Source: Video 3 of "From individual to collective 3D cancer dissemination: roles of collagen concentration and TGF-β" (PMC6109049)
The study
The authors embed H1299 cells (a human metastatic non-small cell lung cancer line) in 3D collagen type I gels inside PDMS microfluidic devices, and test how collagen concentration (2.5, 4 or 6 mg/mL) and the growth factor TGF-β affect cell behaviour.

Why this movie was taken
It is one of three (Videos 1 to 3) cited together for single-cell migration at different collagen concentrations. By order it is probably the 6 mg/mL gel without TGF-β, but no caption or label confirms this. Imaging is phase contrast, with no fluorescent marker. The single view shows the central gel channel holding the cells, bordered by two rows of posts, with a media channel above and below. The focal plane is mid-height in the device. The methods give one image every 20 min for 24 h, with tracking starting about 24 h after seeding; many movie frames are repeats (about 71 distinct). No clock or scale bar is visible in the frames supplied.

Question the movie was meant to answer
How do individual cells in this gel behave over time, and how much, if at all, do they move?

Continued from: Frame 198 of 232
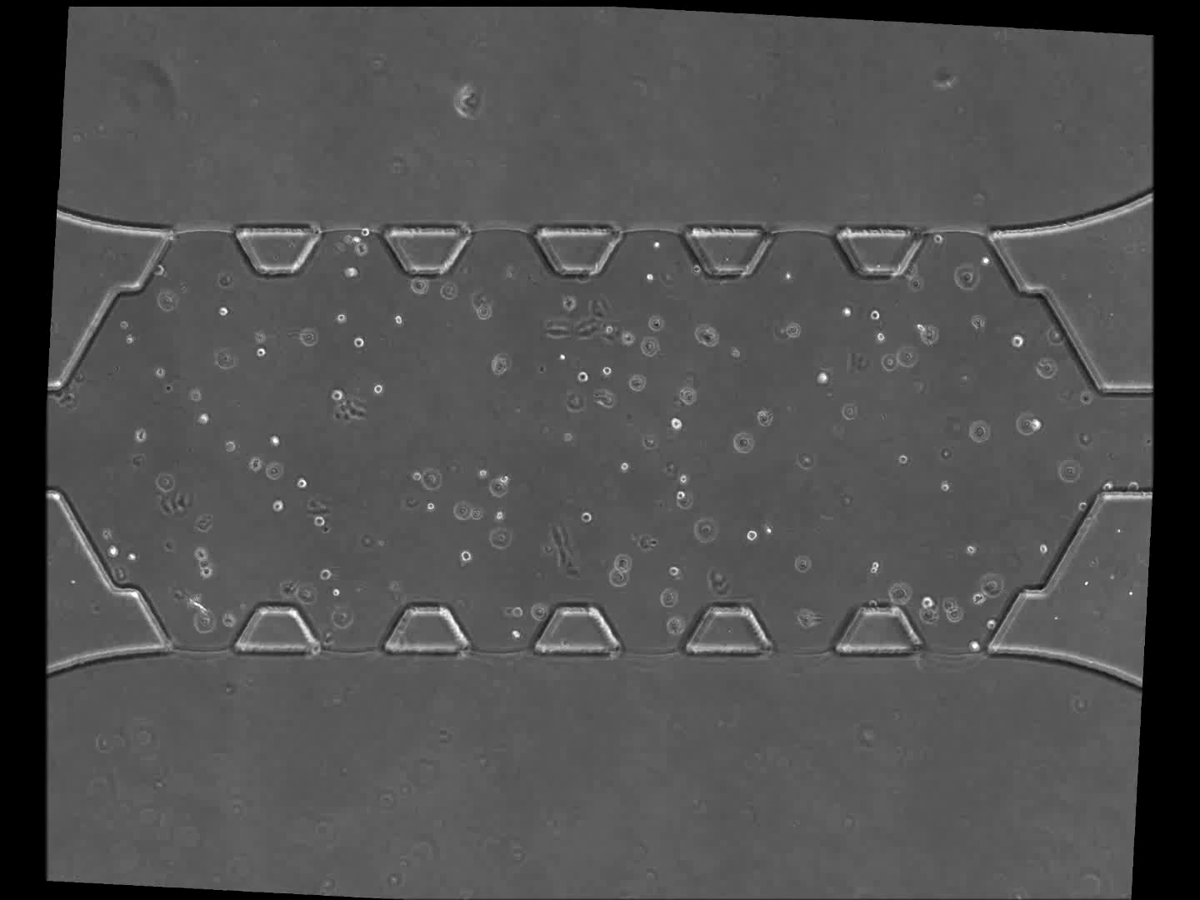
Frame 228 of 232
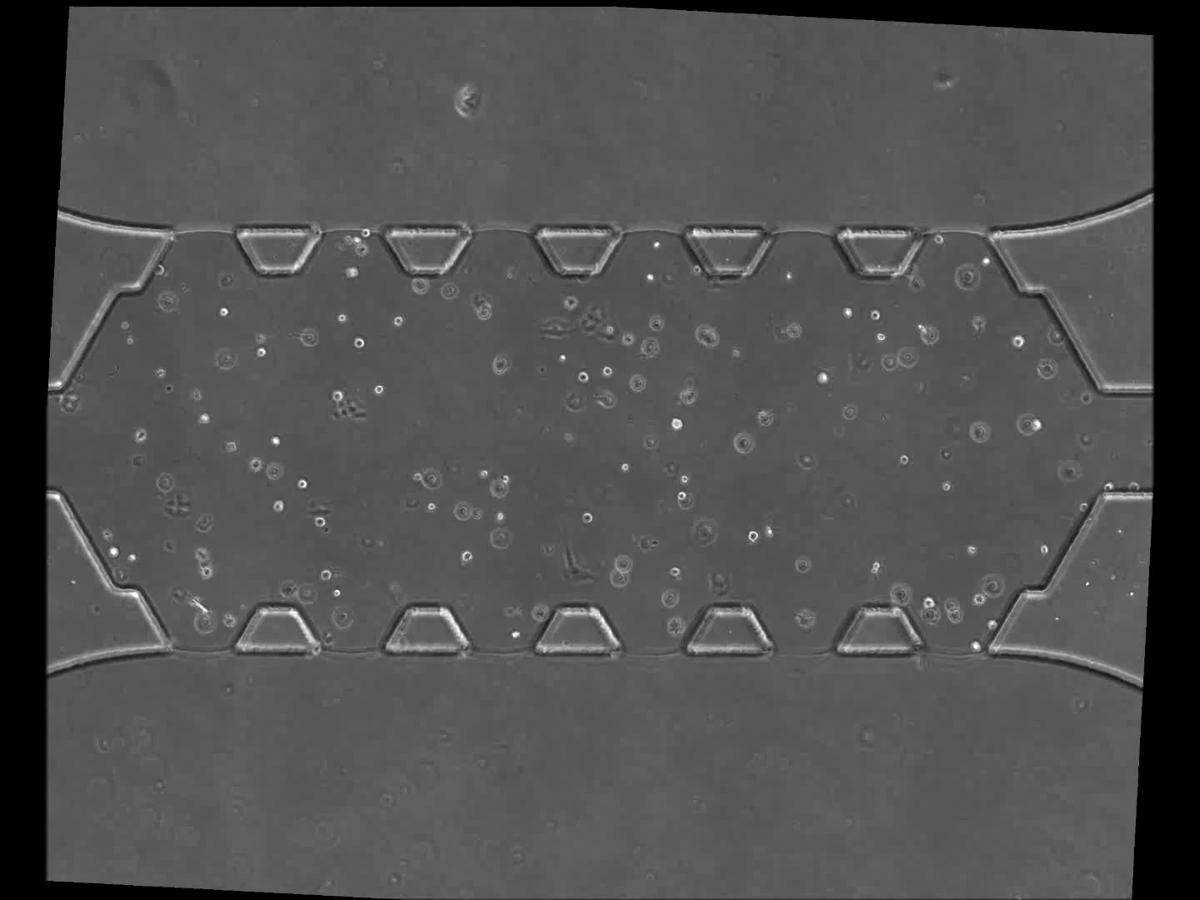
The mobile H1299 minority ends the movie as it began, spreading and contracting within small territories, while most cells stay round and in place. Between the two rightmost lower posts, the cell keeps its ragged outline for about the first half of these three hours, then draws in to a compact body on the same spot, again without visible daughters. Above the middle lower post, the two likely daughters turn from one line into an angled pair: the upper stays thin and steep, while the lower broadens and swings sideways along the top of the post. It probably gripped new fibrils rather than advanced along the old axis. Beneath the middle upper post, the end-to-end array lasts until the final step, when its right-hand members draw into a compact group, so that slide is not sustained either. At the left end of the gel, beside the upper wall, a lobed cell or group rounds up with bright inner bodies; division is possible but not resolved.

No clear escape from the gel is seen. Across the movie, protrusion and traction work in a few cells but rarely give lasting displacement. Small pores or weak proteolysis could explain this, but the viability of most round cells and any effect of collagen concentration remain untested here.

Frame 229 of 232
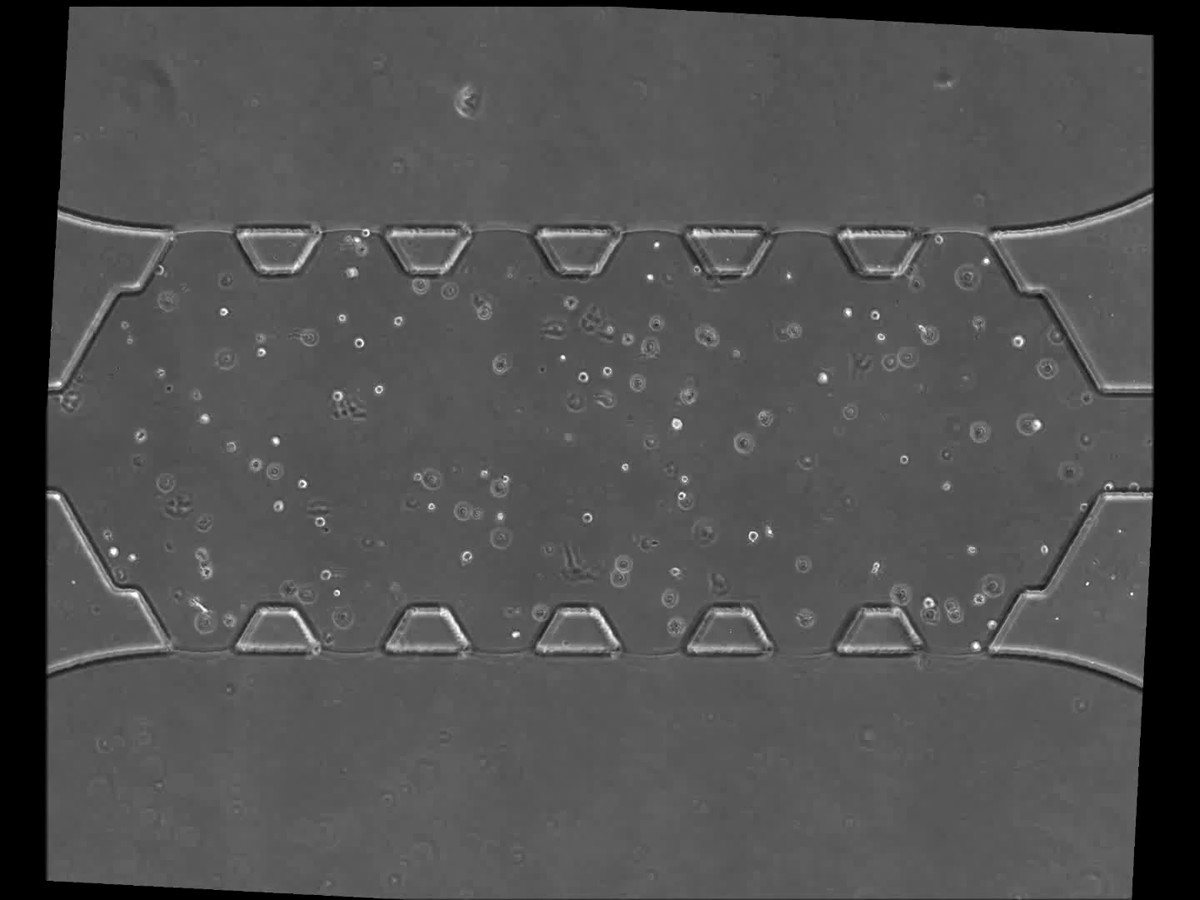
The mobile H1299 minority keeps reshaping in place during what is probably a single 20-minute imaging step, while most cells stay round and do not move. Above the middle lower post, the steep spindle and its broader partner keep their angled arrangement, but a short extra oblique process now appears between them, giving the pair a fan-like outline. Actin-driven protrusion along another set of fibrils could produce this, though one cell's new arm cannot be told from a neighbour coming into focus.

Beneath the middle upper post, the left-hand elongated cell shortens away from the group to its right, which stays a tight, rounded cluster with several lobes. Tension released at one grip could shorten the cell this fast. In the upper right of the gel, the dark, irregular cell becomes more distinct, which could be spreading or a small change in depth. The cell between the two rightmost lower posts stays on its spot. Protrusions therefore change within one step, but no cell body clearly advances.

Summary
H1299 cells in collagen must grip fibrils, protrude and pull their bodies through pores, deforming themselves or the mesh. Most stayed round and in place for the roughly 24 h filmed (times assume evenly spread frames). A minority worked the gel repeatedly. By about 4 h, two elongated cells below the middle upper post had parted end to end; they closed up near 15.5 h and parted again near 20 h, without lasting progress. Above the middle lower post, one cell rounded up at about 12.5 h, stayed smooth for nearly two hours, and by about 16 h had been replaced by two spindles, probably daughters of a division. The cell between the two rightmost lower posts alternated between ragged and compact on one spot. Three bright round cells abruptly lost their halos, probably by dying. Actin protrusion, integrin grip and actomyosin contraction probably drive the shape cycles, but none of these molecules is labelled. Neighbours changed out of step while round cells held position, so gel drift does not explain the activity.

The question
The movie answers this partly. Most cells barely move: about 50 bright round cells followed from frame 1 to 229 shifted by a median of about a tenth of their diameter, and none by more than about a third. A few others elongate, retract and shift by less than about a cell length. Frames 27, 49, 151 and 194 show parting, closing and reparting below the middle upper post; frames 121, 146 and 157 show the probable division. No cell clearly enters a media channel. By the same position test, about 92% of the bright cells kept their place here, against 56% in companion Video 2 and 27% in Video 1, where many cells are elongated. Speeds and the mobile fraction still need tracking, and movement in depth is invisible. The gel conditions are unconfirmed, so this ordering does not prove that dense collagen causes the confinement; in fibrosarcoma gels, speed was higher at 4 to 6 mg/mL than at intermediate density (PMC4589685).

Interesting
First, growth may continue where migration does not. The cell above the middle lower post probably divided, and beside the bright round cell in the left half a few outlines in frame 1 become several lobes by frame 198. Daughters that stay together would build small clusters. Confidence is moderate for the first, low for the second. Nuclear labelling with 3D tracking would separate daughters from protrusions.

Second, one cell between the rightmost lower posts repeatedly spreads and retracts in place without visible daughters, sending processes first to one side and then to the other. It may protrude normally but fail to move its nucleus or hold its grip. Confidence is moderate, since focus could contribute. Actin and nuclear reporters, with MMP inhibition or larger pores, would test this.

Third, cells below the middle upper post part and close along a shared axis. They may reuse aligned fibrils or a proteolytic track, or be daughters of an elongated division, a mode described for other cancer cells in collagen (PMC4872764); confidence is low because collagen and nuclei are unseen. Reflectance imaging of fibrils, a nuclear label and myosin inhibition would distinguish these.

